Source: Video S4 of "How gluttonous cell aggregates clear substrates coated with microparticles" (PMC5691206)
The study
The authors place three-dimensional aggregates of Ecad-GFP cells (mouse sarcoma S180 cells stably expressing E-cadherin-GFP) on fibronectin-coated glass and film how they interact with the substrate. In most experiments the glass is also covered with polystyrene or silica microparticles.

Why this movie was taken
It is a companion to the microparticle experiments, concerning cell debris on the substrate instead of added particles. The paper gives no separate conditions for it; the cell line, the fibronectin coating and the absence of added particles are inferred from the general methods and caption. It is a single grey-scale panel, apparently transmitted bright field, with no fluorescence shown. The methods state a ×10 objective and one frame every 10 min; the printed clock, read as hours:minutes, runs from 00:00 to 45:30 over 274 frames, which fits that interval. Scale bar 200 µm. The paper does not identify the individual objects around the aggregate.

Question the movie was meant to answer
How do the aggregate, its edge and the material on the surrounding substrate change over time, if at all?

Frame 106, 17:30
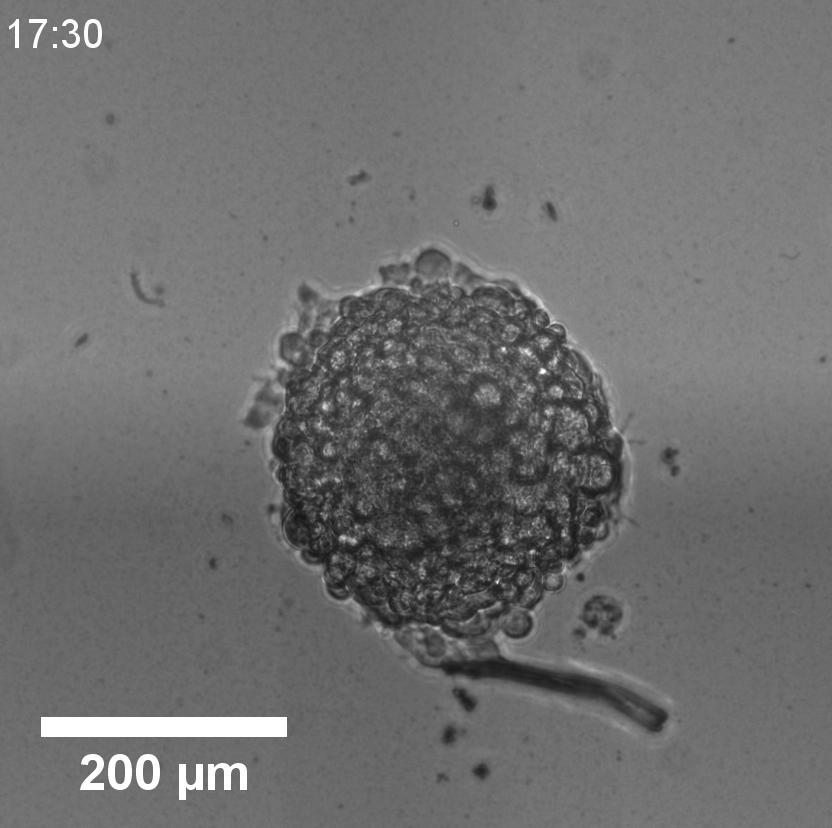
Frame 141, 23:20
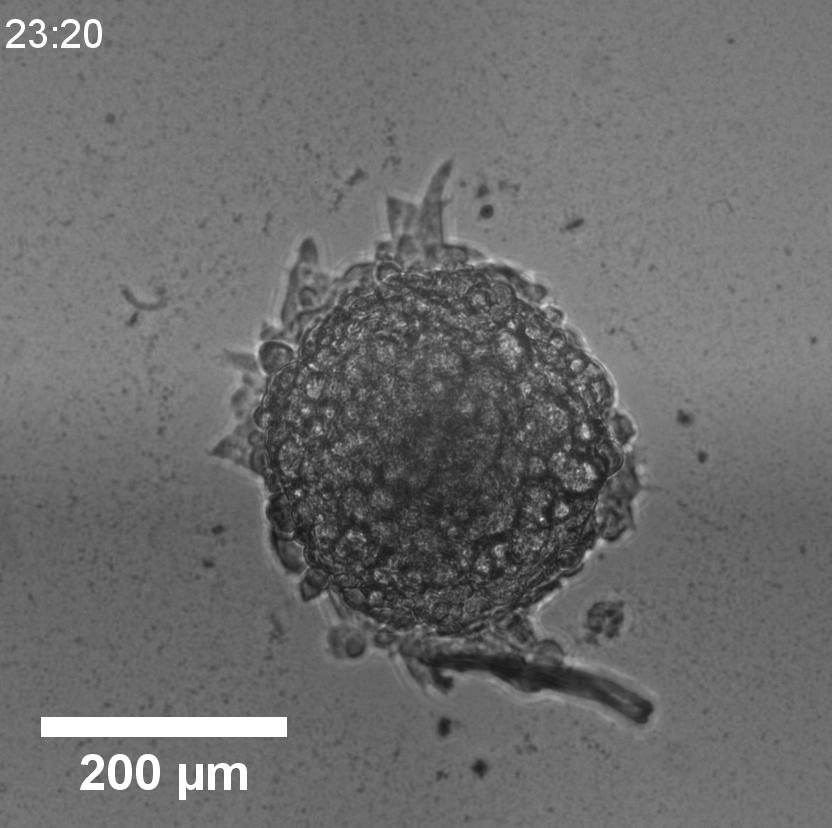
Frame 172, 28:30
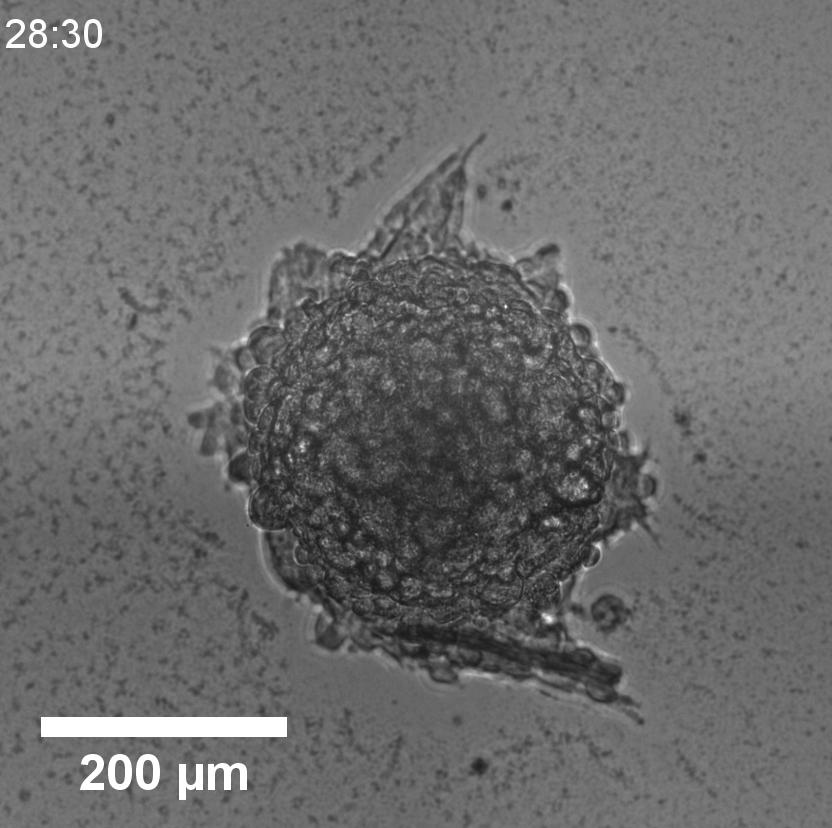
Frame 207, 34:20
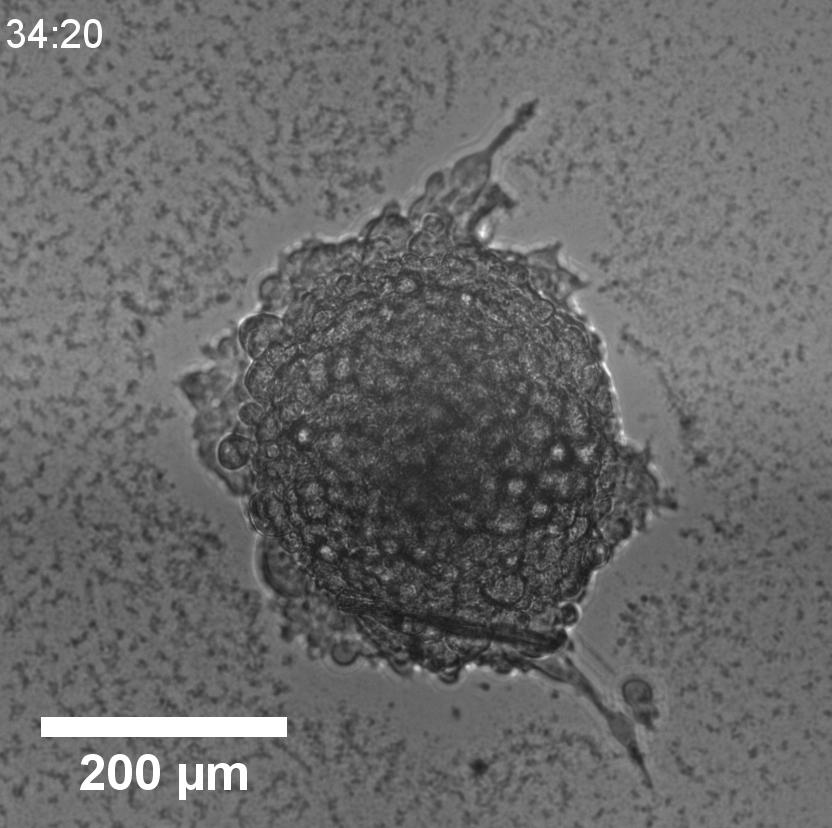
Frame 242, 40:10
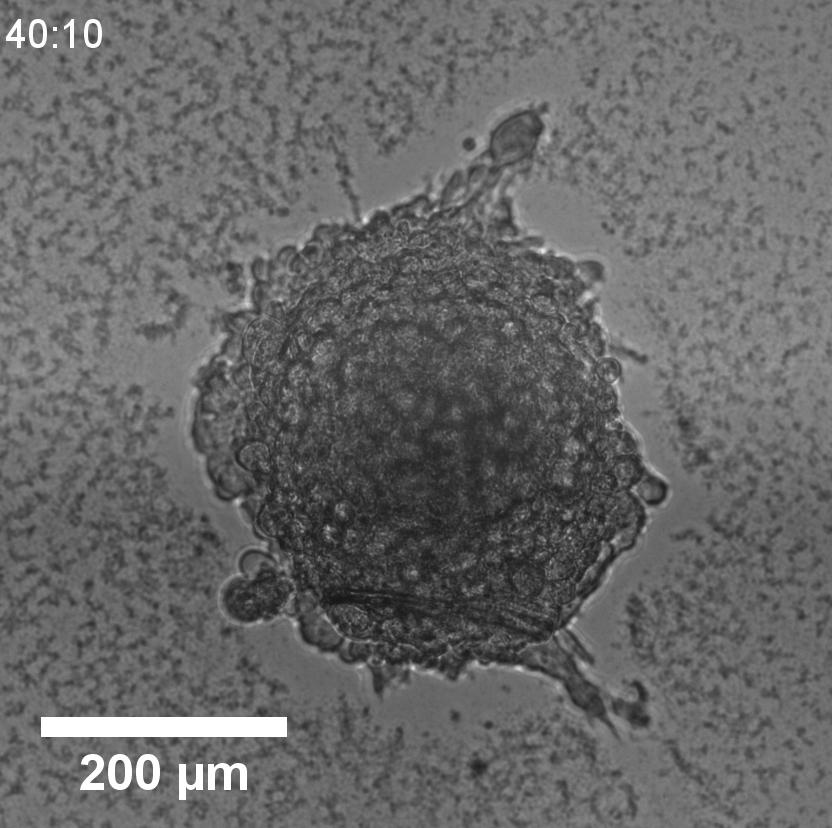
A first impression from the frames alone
Fibre uptake runs as a burst and a stall, timed to cells covering its whole length. The notes give an average of about 7 µm per hour between 23 and 34 h. Rough positions of the far end on the contact sheets suggest most of that travel falls between about 26:00 and 32:30, at roughly 10 µm per hour or more. The far end then almost stops once the fibre lies inside the outline. The burst begins as cells reach and pass the far end. Over the same hours the fibre slides inward while a cell process lengthens outward from that end. This opposed motion fits a crew of cells walking along the fibre and pushing it back beneath them, so speed would depend on how many cells grip it. The stall could mean that cells on both sides now pull against each other. Cell recruitment and force balance are inference; the timing and opposed motion are seen. Release of the fibre from the glass is an alternative trigger.

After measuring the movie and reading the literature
A fibre is pulled in with a late burst
In one movie, a roughly 0.2 mm fibre beside a clump of cells crept towards it for hours, moved several times faster from about the time a cell reached its far tip, and slowed again once inside; why it sped up is not known.

What cannot be tested comes first. This is one fibre, in one aggregate, in one movie. There is no force measurement, no blocked contraction and no second fibre, so cause is open.

A fibre about 0.2 mm long lies below a sarcoma cell aggregate and ends up inside it. The first reader proposed a burst and a stall, timed to cells covering the fibre. I tracked its far end frame by frame, corrected for drift, and read both ends by eye.

The burst is real. The fibre creeps at roughly 1-3 µm/h for hours. Around frames 150-157 (about 25-26 h) it changes gear, reaching 10 and then 14 µm/h. A two-slope fit beats a straight line and a parabola, though one longer fit puts the change at frame 161. Both ends travel similar distances, so the fibre moves nearly whole, with some rotation and straightening. A debris clump beside it hardly moves meanwhile, so the fibre slides past its neighbours. From about frame 198-200 it slows sharply as its tip becomes flush with the aggregate. That part is hand-read or loosely tracked.

The timing with cells is close: a thin process first passes the far tip at frame 154. But the account needs three corrections. Speed did not follow coverage: the cell front advanced from about 40 to 75 % of the length with no rise in speed. Any link is a threshold at the tip. Next, the process did not push outward while the fibre slid inward; for nearly four hours its tip stayed put and the fibre withdrew from it. Last, a tug-of-war stall is unlikely: a strand linked the outer cell to the fibre's end corner while it moved fast, and when it parted near frame 202 the fibre did not resume.

My preferred reading, at about 40 %, is that cells gain a hold beyond the tip and the fibre is then driven inward. Three results speak against it. The fibre kept moving at about 9 µm/h with its tip bare. A second clump was hauled in beside the inner end from about frame 148, before the tip was reached, so cells there were already pulling. And the left end gave no clean onset. Release of the bent end from the glass is the main rival.

In the parts read, the source paper mentions the movie only as debris phagocytosis; Figures 1-4 show other experiments. Collective transport of objects far larger than a cell is known in amoebae, and phased uptake of long fibres in macrophages. This is a new case of a known kind.

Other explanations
1. Release of the bent far end from the glass, or roll of the fibre, under existing traction (about 30 %). For: the end swings as much as it slides, the fibre straightens, and motion continues with the tip bare. Against: the fibre had already crept since about frame 85-100, so it was not firmly stuck. Cells may cause the release. Not tested: focus or height.

2. Stronger pull by cells at the inner end, unrelated to the far tip (about 20 %). For: clump B beside that end is pulled in at about 19 µm/h from frame 148. Against: clump A, lying between clump B and the fibre, hardly moves over frames 152-164.

3. Speed proportional to covered length or number of gripping cells (about 5 %). Against: coverage roughly doubled over frames 112-150 with no rise in speed, and speed fell when covered. Cells were not counted.

4. Passive carriage by aggregate growth or rotation (about 3 %). Against: no matching burst in nearby patches or clump A. It may explain the slow late drift.

5. Drift, splice or tracking artefact (about 2 %). Drift was corrected and the kymograph speeds up smoothly.

On the stall alone: a tug-of-war is unlikely (about 10 %). A strand joins the outer cell to the fibre-end corner at frames 184-201 while the fibre still moves at about 10 µm/h, and parts at 201-203 with no speeding up. Whether the strand holds the fibre or a cell on it cannot be seen. A simpler reading is that nothing outside remains to be drawn in.

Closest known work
Nearest opened: PMC6364505 (passages): Dictyostelium streams and clusters collectively move objects 100-250 µm wide. Same: many adherent cells transport an object over ten times cell size. Differs: chemotactic amoebae, no uptake into a spheroid, no speed change tied to cells reaching an end in the passages read.

PMC12998087 (opened, passages): one macrophage pulls in a long fibre, stalls, extends a pseudopod along the shaft, bends it and completes uptake. Same: phased uptake with a protrusion along the fibre. Differs: single phagocyte, nanowire, minutes, stall before completion.

PMC5668372 (seen in search, not opened): platelets pull fibrin fibres hand-over-hand.
PMC6549298 (seen in search, not opened): live imaging of macrophage uptake of asbestos fibres.
PMC5691206 (source, opened): debris uptake in general only.

Left as new: a single case of a spheroid drawing in a long fibre whole, with measured slow, fast and slow phases.

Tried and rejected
Template tracking of the far end fails after about frame 190. The automatic edge in a check jumps to neighbouring cells, so its speeds of +0.2 and -14.8 µm/h were discarded. Left-end tracking scattered over frames 131-169 and was rejected for timing. Proportional coverage failed. The grain in another movie was rejected as a replicate. Clump A as a second contact-triggered case was not accepted: it moved about 12 px around frames 132-136, but contact was not cleanly timed and correlation falls below 0.8 after frame 164. Clump B is not a clean second case either, because it crept about 8 px before visible contact. Searches for cells or spheroids pulling loose fibres found no direct precedent, but cover only openly licensed titles and abstracts.

